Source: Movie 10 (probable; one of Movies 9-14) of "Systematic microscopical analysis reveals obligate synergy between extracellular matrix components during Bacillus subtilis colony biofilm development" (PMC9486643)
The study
The authors use time-lapse confocal imaging to follow colony biofilms of B. subtilis NCIB 3610 and of mutants lacking extracellular matrix genes, growing on MSgg agar at 30 °C, and measure how cells and biomass grow and move.

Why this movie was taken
It belongs to a series filming the outer edge of the colony, outside the 'coffee ring' of founding cells left by the dried 1 µl spot. The strain lacks sipW, which encodes the signal peptidase that processes TapA and TasA for secretion. About 20% of founding cells constitutively express GFP (shown in grey to white); the other 80% are unlabelled and give contrast. Single panel, 10x objective; the colony interior is to the left and radially outward is to the right. Frames are 10 min apart; the printed clock gives time since cells were deposited, 10 h 30 min to 23 h. Scale bar 100 µm.

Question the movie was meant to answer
Without sipW, how do the cells at the colony edge behave over time, and does the edge position change?

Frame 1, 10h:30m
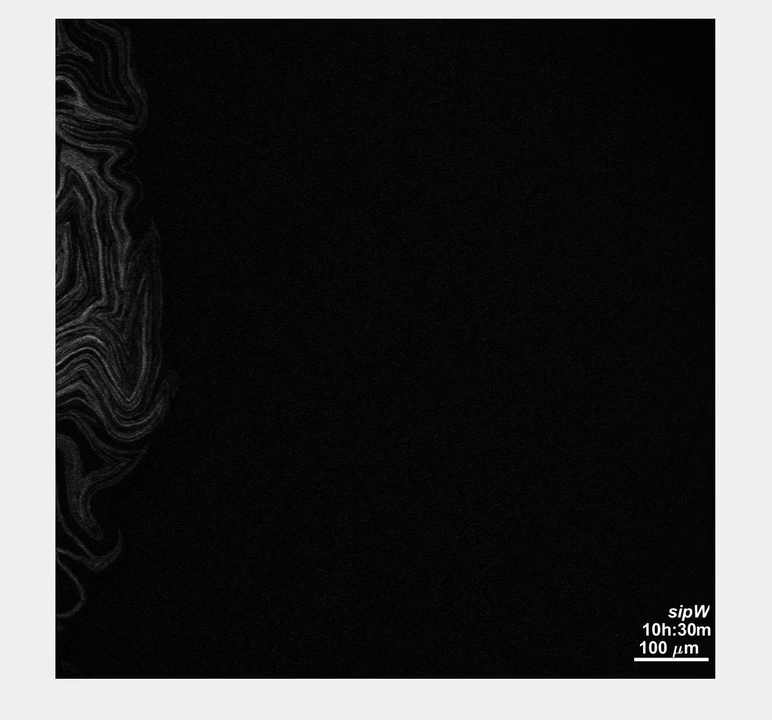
The colony edge is expanding as a sheet of rod-shaped cells that grow and divide end to end without separating, so each lineage becomes a long chain. In *B. subtilis* biofilms, chaining cells repress motility and autolysin genes, and matrix producers secrete exopolysaccharide and TasA fibres. SipW processes TasA and its partner TapA for export. This mutant should therefore lack normal TasA fibres but can still make exopolysaccharide and, in principle, chains. The experiment probes whether such cells keep order at the edge and keep pushing it outward over the agar.

At 10 h 30 min the chains are intact and bundled: GFP-expressing lineages run as continuous, nearly parallel strands, separated by dark lanes probably filled with unlabelled lineages. The strands bend into hairpins and nested zigzags, as expected if chains elongate along their length while neighbours and agar friction resist, so that they buckle. Along much of the rim the strands run parallel to the edge or loop back, so the front is lobed, made of chain flanks and folds rather than free tips. It reaches at most about 160 µm into the field; unlabelled cells could lie slightly beyond. TasA fibre export is thus not needed for this early chained, folded architecture.

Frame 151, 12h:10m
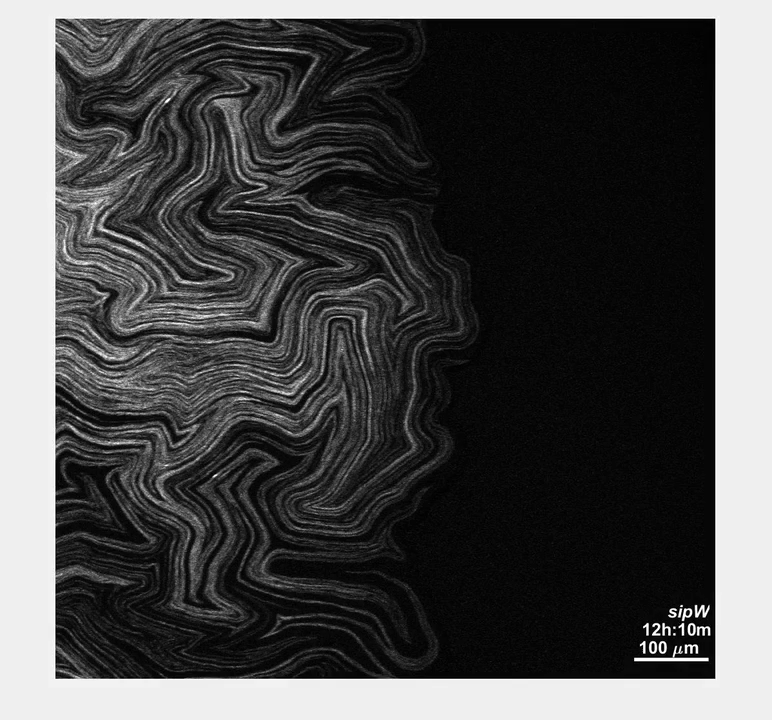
The chains keep elongating and dividing without separating, and this growth drives the edge outward at a steady rate of about 4 µm/min. The farthest GFP-labelled front goes from about 160 to 570 µm into the field, and the edge averaged along its length keeps the same pace, with no slowing. Growth seems spread through a broad band: an unusually bright cell or cluster well behind the rim moves out at roughly half the edge speed, so the tissue between it and the front stretches as new cells are added.

Recognisable folds travel outward while widening and sharpening into nested, sharp-cornered bends, which fits repeated buckling of confined, elongating chains; in other chaining *B. subtilis* colonies, friction with the agar localises such buckling [PMC6533293]. Labelled strands stay continuous, with no sign of dispersing or swimming cells. Neighbouring lobes close around a notch where strands fray, leaving a dark cleft, perhaps unlabelled cells.

GFP rises smoothly with distance behind the dim rim, over several hundred µm. Older cells may have accumulated more GFP, or the sheet may be thicker there. Strands are still separately resolved and do not cross, so layering has no direct support yet. Normal TasA export is therefore dispensable for fast early expansion.

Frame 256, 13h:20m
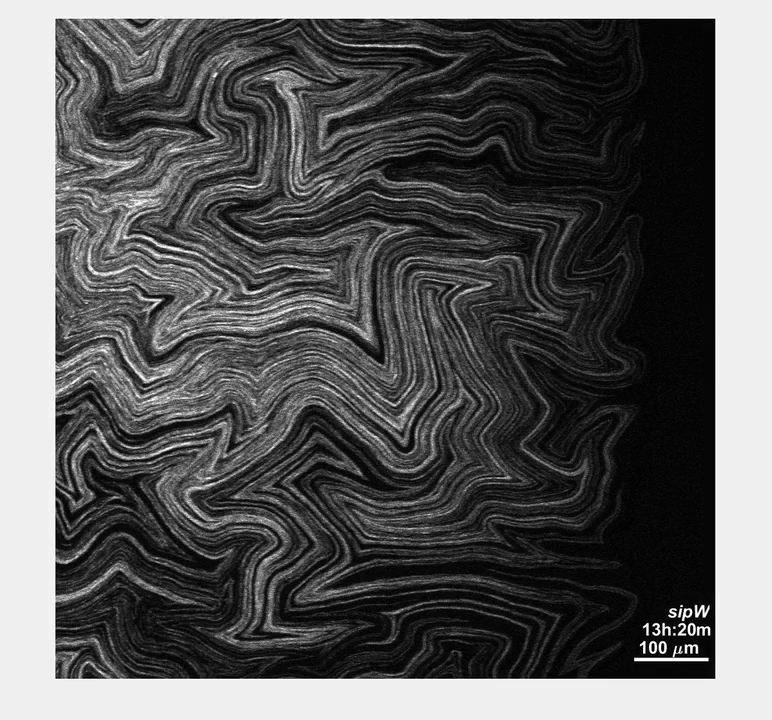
The chained sheet keeps growing through a wide band behind the rim. The leading labelled lobe now advances at about 3.2 µm/min, reaching about 790 µm into the field, but the edge averaged along its length still moves at about 3.7 µm/min, close to its earlier 4. The colony is therefore not slowing much; lagging parts of the rim gain on the leading lobe, so the front becomes straighter overall while keeping small hooks and clefts.

Speed rises with distance outward: the bright cell deep in the sheet moves at about 0.9 µm/min and a sharp fold corner nearer the rim at about 2. This is what distributed elongation and division would give, each belt pushing the cells ahead of it. Behind the rim, the once straight flanks of a long hairpin fold into fine zigzags, supporting secondary buckling as confined chains lengthen. The earlier dark cleft persists as an enclosed pocket, strengthening its reading as unlabelled lineages.

GFP in the inner sheet swings up and down several times without any matching change in chain layout, so it reflects focus or illumination and says little about thickness. Chains still show no dispersal without SipW.

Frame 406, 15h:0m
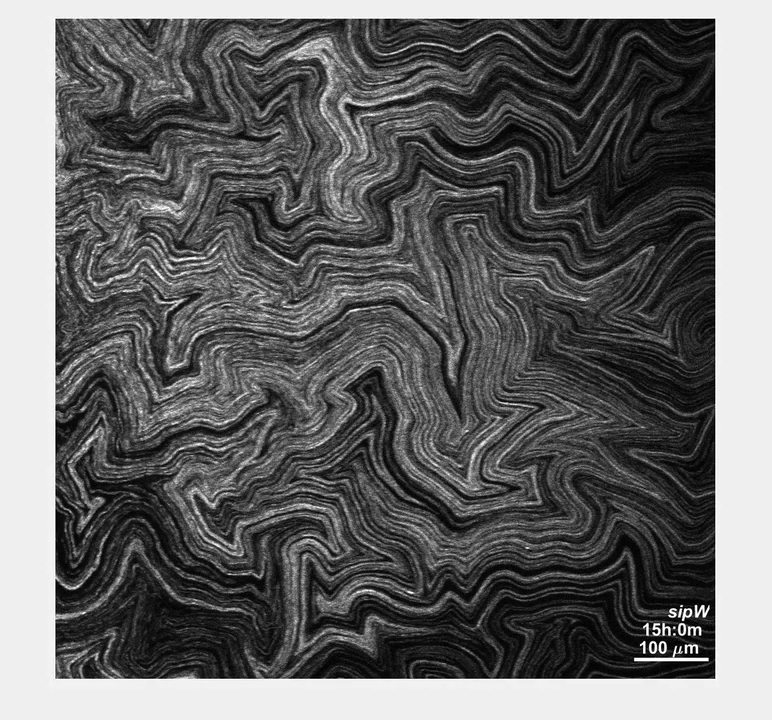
The labelled front is still advancing at about 3.5 µm/min at 13 h 40 min, its last clear measurement. It reaches the limit of the field from 13 h 50 min and has left along most of its length by about 14 h 10 min, so edge position can no longer be followed directly. Behind it, the sheet still moves outward but more slowly. A deep, dark V-shaped fold in mid-field falls from about 1.7 to 0.5 µm/min, and a forked fold deep in the sheet shifts only about 20 µm in 100 minutes.

Chains nevertheless keep lengthening while outward motion fades, so the extra length goes into folding. The bright, straight hairpin becomes wavy, and long strands that pointed radially outward crumple into zigzags. Growing cells beyond the old rim, and friction with the agar, probably resist displacement; slower growth of inner cells from nutrient depletion could also contribute.

Brightness flickers between time points, so interior thickening remains unproven. GFP does rise in the formerly dim outer band, consistent with filling or layering behind the front. Strands stay continuous without normally processed TasA, with no visible dispersal.

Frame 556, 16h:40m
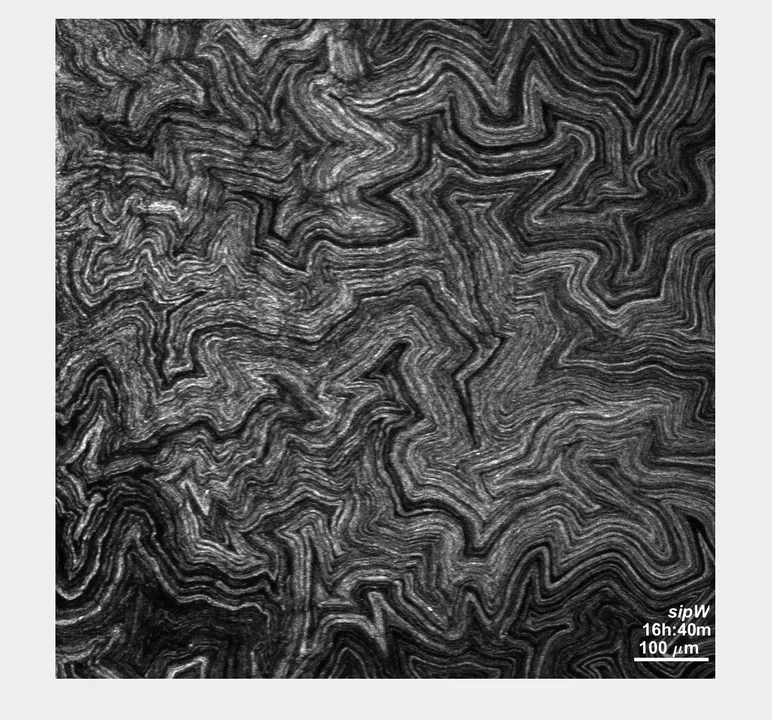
Chain growth is now turning into folding more than outward transport. The forked fold deep in the sheet stays put for 100 minutes, and the tip of the mid-field V advances only about 14 µm, nearly all of it before 16 h, while drifting sideways by a similar amount. The strands around the bright deep cell even slip about 14 µm back toward the colony interior as they fold, so lengthening chains now displace neighbours in whichever direction gives way. Only the outermost sheet still moves out steadily, at about half a micrometre per minute.

Chains are still lengthening: gentle waves in the outer sheet deepen into square-cornered U-shaped folds, the V's once straight limb kinks sharply outward, and inner strands become finely corrugated. Neighbouring lineages bend together, as expected of a packed sheet under compression.

In the inner sheet, from about 15 h 40 min, small blocks of striated chains lie across the surrounding strands and interrupt them. Some chains have probably buckled up or been pushed over others, starting a second layer, as happens at buckled regions of other chaining *B. subtilis* biofilms [PMC6533293]; uneven focus could mimic this. The outer band closes much of its brightness gap with the interior, despite the flicker, which supports filling in behind the departed edge. Without SipW, lineages stay largely coherent and show no dispersal.

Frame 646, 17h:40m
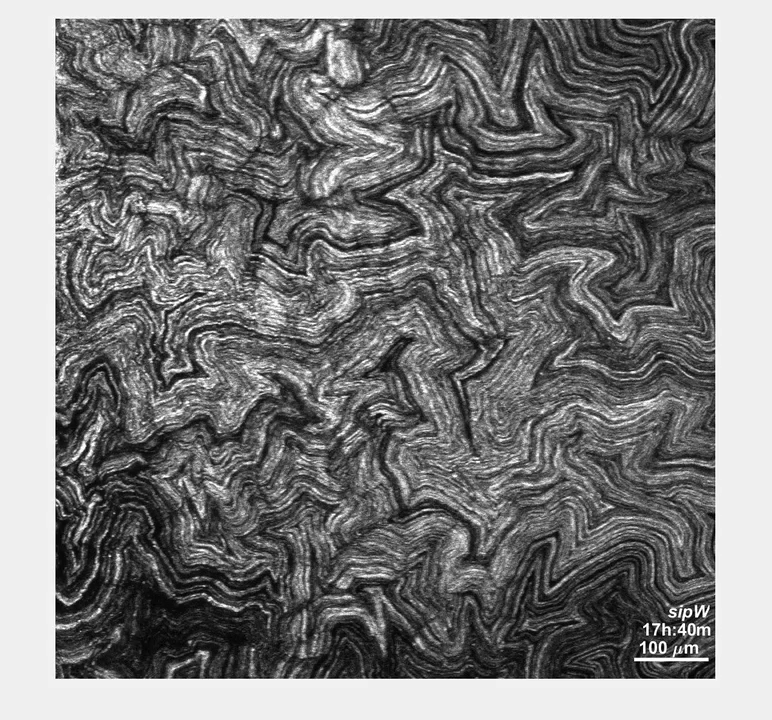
The chains are still growing, but almost all of that growth now goes into folding and probably into stacking. The deep forked fold and the mid-field V tip gain nothing radially. In the outer sheet, a bright needle-like fold still creeps outward about 23 µm in the hour. Displacement therefore still rises outward, but slowly. Nearby, a flat-bottomed U sharpens toward a V and other loops narrow, as expected when lengthening chains are squeezed between their neighbours.

The second-layer reading gains support. The inner blocks of striated chains keep their places and sharp borders through the brightness flicker, so momentary defocus explains them poorly. New ones form farther out: a striated patch just outward of mid-field is distinct by 17 h 10 min, and near the old rim short wedges of chains cut across their neighbours along a dark line by about 17 h 30 min. In lower mid-sheet, a smooth arched bundle develops where finely corrugated chains had lain, ending abruptly against a narrowing dark lane. Chains in these places have probably buckled upward and slid over their neighbours, though a single focal plane cannot prove it. Most lineages remain continuous strands, so folding and local reordering proceed without SipW, with no visible dispersal.

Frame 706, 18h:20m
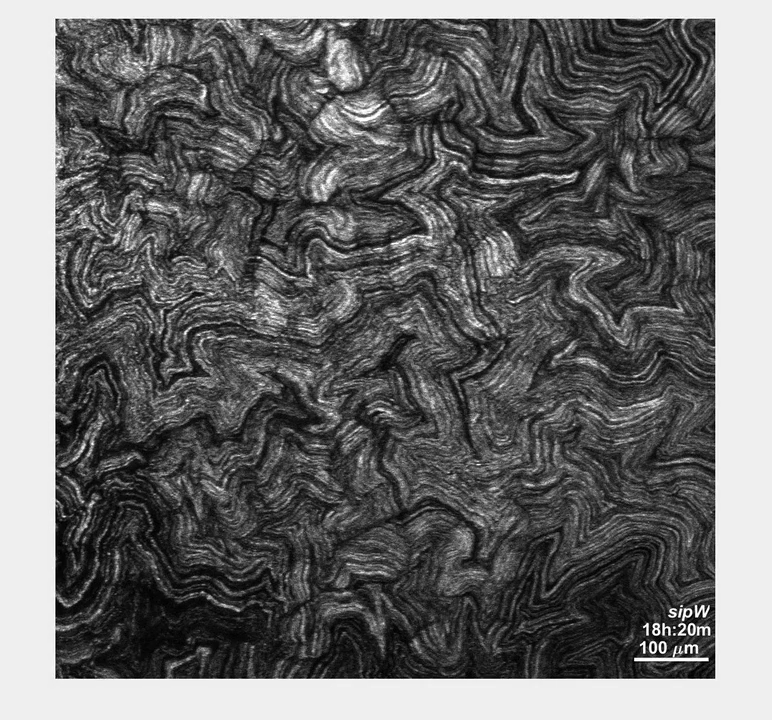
The chained sheet has almost stopped moving outward, and continued growth is now probably relieved mainly by local overriding, with chains pushed on top of their neighbours. The deep forked fold and the mid-field V stay put, and even the outer needle-like fold gains only about 6 µm in 40 minutes, less than half its speed over the previous hour.

The blocks of striated chains in the outer half become sharper. Just outward of mid-field, the striated patch becomes a compact block with its own chain direction and crisp borders, and stands out most strongly while the surrounding sheet dims, so general flicker does not explain it. Near the old rim, the wedges of crossing chains enlarge into a fan-like cluster that interrupts once continuous loops. In the inner sheet, a zigzag bundle rounds into a smooth bowl of nested arcs.

This suggests stacking now reaches from the inner sheet to the old rim, probably where compression exceeds what in-plane folding can absorb, although one focal plane cannot show height. Chains within each block stay aligned and cohesive without SipW, so neighbours probably move as bundles rather than as single cells.

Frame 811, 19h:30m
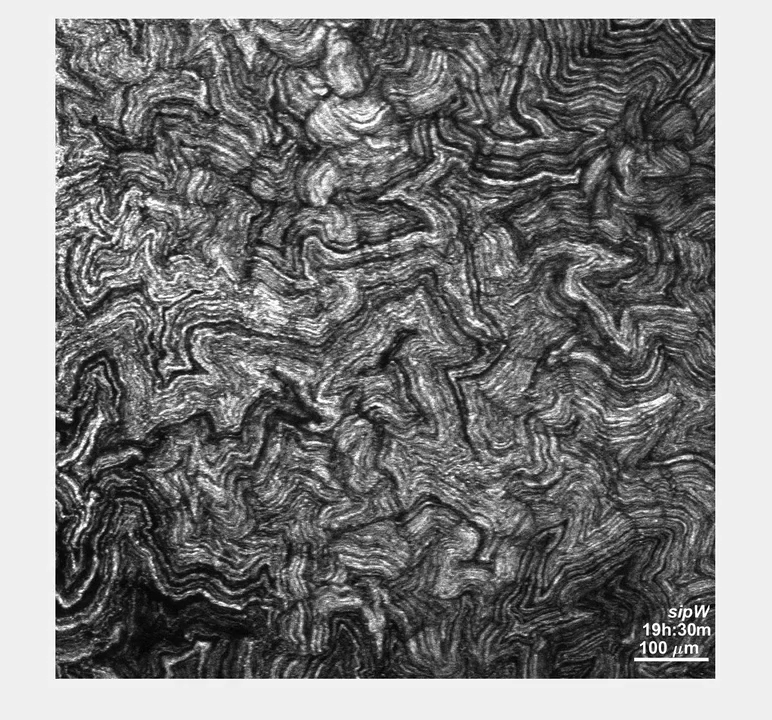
Outward transport has essentially stalled across the visible sheet, but chains away from the inner sheet still rearrange, so growth probably continues there and is absorbed by folding and stacking. The forked fold and the bowl of nested arcs keep their layout for 70 minutes, and the outer needle-like fold gains only about 3 µm.

In the outer sheet, previously smooth nested chains become finely corrugated, and the limbs of a large V fold crumple and are partly interrupted. In lower mid-sheet, a small striated patch enlarges into a rounded bundle that obscures a dark lane beside it, supporting continued overriding. Fan-like blocks near the old rim also become more distinct.

The quieter inner sheet may be growing more slowly, perhaps from nutrient depletion, or adding cells out of plane. The mid-field block keeps its outline but loses its brightness contrast, so brightness alone does not track stacking. Without SipW, bundles remain cohesive, with no visible dispersal.

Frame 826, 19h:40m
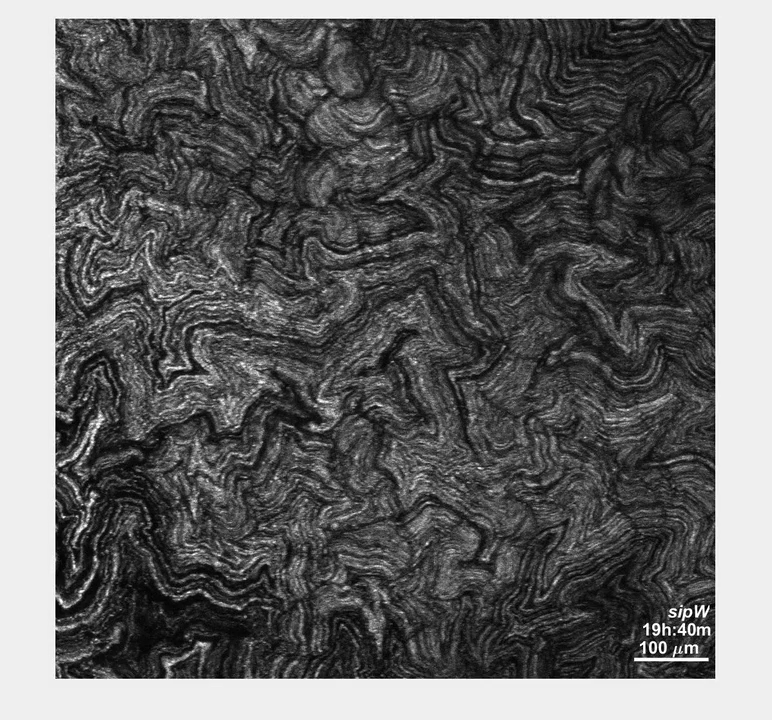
The chained sheet does not visibly reorganise in these 10 minutes. The bowl of nested arcs, the zigzag hairpins below it and the block with its own chain direction just outward of mid-field keep their shapes, borders and neighbours. Outward transport therefore remains stalled, and any continuing elongation, folding or stacking is too slow to resolve over one interval.

GFP signal drops by about a third across the sheet, but this probably does not report a biological loss. GFP is generally stable, and diluting it this much by growth would require about half as much cell mass again in 10 minutes, with obvious chain lengthening. A change in focus is likelier than one in illumination alone, because the loss is uneven: it grows toward the outer sheet, is slight in part of the inner sheet, and is strongest in the rounded bundles, including the arcs and their neighbouring blocks. That would fit bundles lying at a different height from the strands around them, but one step is weak evidence for stacking. Without SipW, the bundles remain cohesive.

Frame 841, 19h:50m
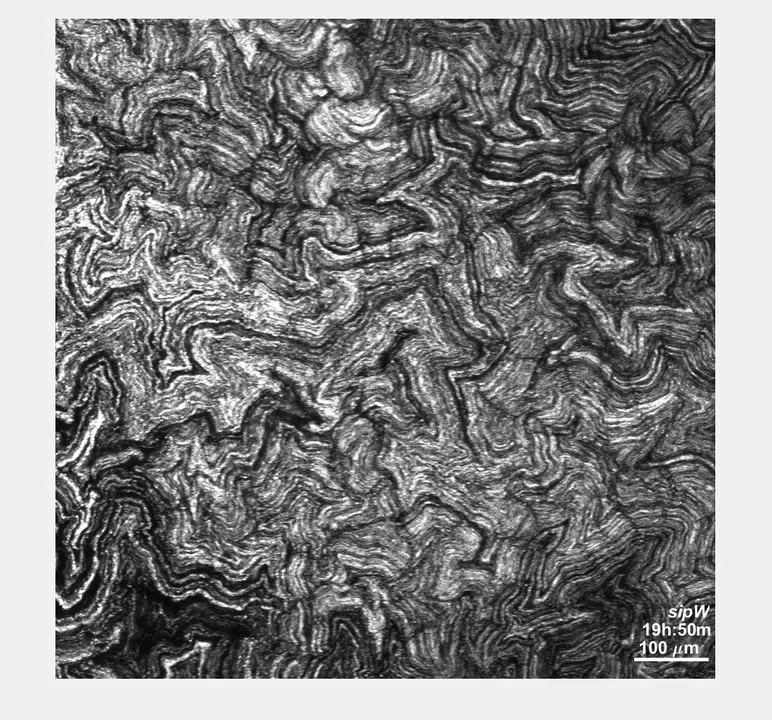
The chained sheet holds its arrangement for another 10 minutes: the nested arcs, the inner zigzag hairpins and the rounded bundles keep their shapes, borders and neighbours, so outward transport stays stalled. Any continuing elongation or overriding is too slow to resolve over this interval. The colony edge itself remains out of view, so this says nothing direct about the front.

GFP signal rebounds across the whole sheet without any matching change in chain layout. New GFP synthesis could hardly brighten so many cells together this fast, so the rebound strengthens the view that the earlier drop came from focus or illumination, not from protein loss. The rounded bundles recover especially strongly, again compatible with their lying at a different height from neighbouring chains, but not proof of stacking. Dark lanes between lineages stay sharp, showing that cells without SipW still hold together as aligned bundles, with no visible mixing or dispersal.

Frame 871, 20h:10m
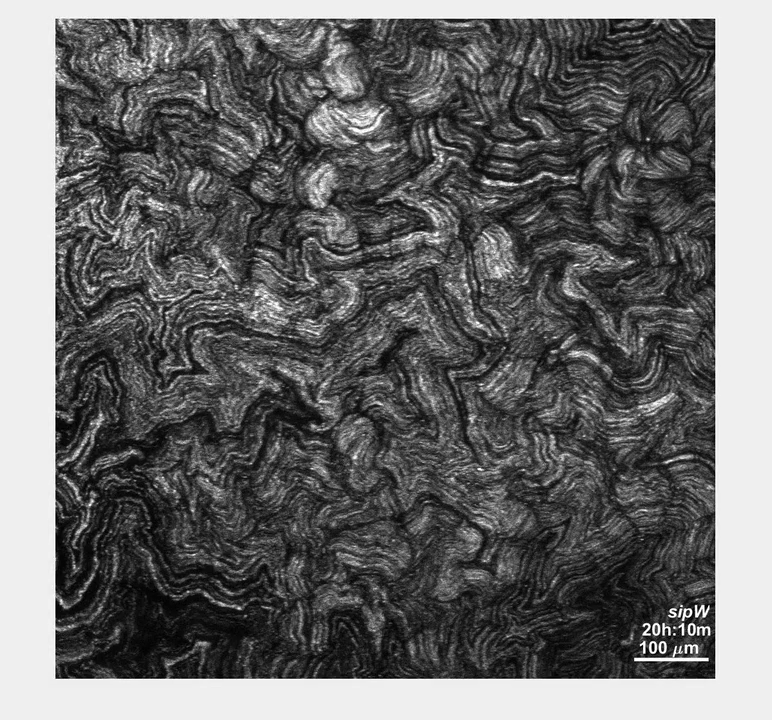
The chained sheet keeps its layout for another 20 minutes. The inner hairpins, the dark lanes between lineages and the rounded bundles stay in place, so outward transport remains stalled and any further elongation or folding is too slow to resolve.

Different parts of the sheet now respond differently as GFP signal falls. By 20 h 10 min the inner and mid-sheet strands dim strongly, yet the bowl of nested arcs and its neighbouring bundle stay bright, and the block just outward of mid-field stands out more clearly than before. Protein loss or new synthesis is unlikely to produce this within 10 minutes, and a uniform change in illumination would not favour particular bundles. A small focal shift across cells at different heights fits better. At 19 h 40 min the arcs lost more contrast than the inner strands, and the reversal now strengthens the case that these bundles have been pushed out of the original plane, although height is not measured.

Without SipW, the bundles still hold together, with no visible dispersal.

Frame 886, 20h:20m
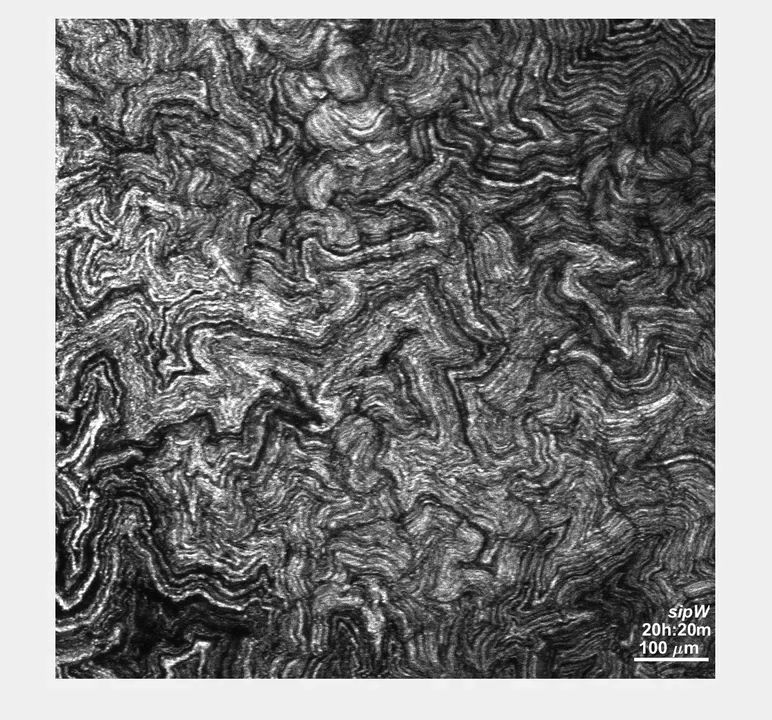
The chained sheet keeps its layout for another 10 minutes. The zigzag hairpins, the dark lanes between lineages and the rounded bundles all hold their shapes and neighbours, so outward transport remains stalled and any elongation or folding is too slow to resolve.

GFP contrast between bundles now reverses. The inner strands brighten strongly, while the bundle above the bowl of nested arcs, parts of the bowl itself and the block just outward of mid-field dim, and the upper block of the fan-like cluster near the old rim darkens most. Cells cannot make or lose stable GFP this fast in opposite directions, so the focal plane has probably moved back toward the level of the surrounding chains. That the same discrete blocks again behave opposite to the surrounding sheet supports their lying at a different height, most likely as chains pushed over their neighbours, although neither height nor which layer is on top is measured.

Without SipW, the lineages remain aligned and cohesive, with no visible dispersal.

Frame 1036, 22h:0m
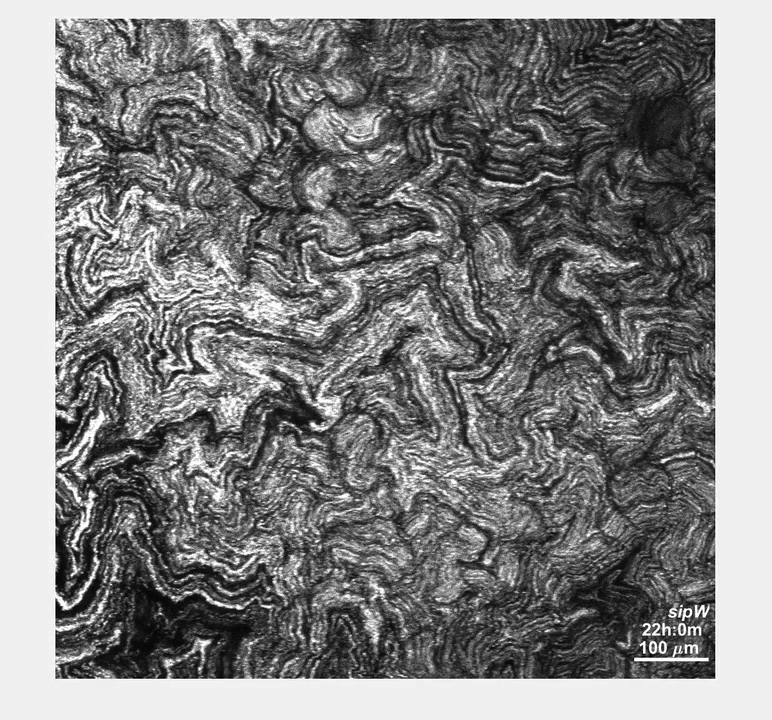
The inner sheet is now mechanically quiet: its zigzag hairpins, forked fold and dark lanes keep their shapes and neighbours for 100 minutes, so elongation there has probably nearly stopped or goes out of plane. Farther out, chains still rearrange slowly. Near the old rim, a shallow U of strands tightens into a steep arch with an abrupt outer end, a neighbouring block gains sharp borders, and in lower mid-sheet a dark cleft narrows as chains close around it. Continued overriding would explain all three.

The upper block of the fan-like cluster near the old rim loses GFP step by step, swinging with focus but sinking to about half the brightness of the sheet around it from about 21 h 20 min. A separate striated block beyond the cluster's lower lobes starts to follow, more weakly, while the lobes between them stay bright for longer. Faint striations remain in both, so chains have probably been lifted out of focus or covered rather than lost. Local cell death, reported at buckling sites in other *B. subtilis* biofilms, cannot be excluded.

Without SipW, aligned bundles still show no visible dispersal; the front itself remains out of view.

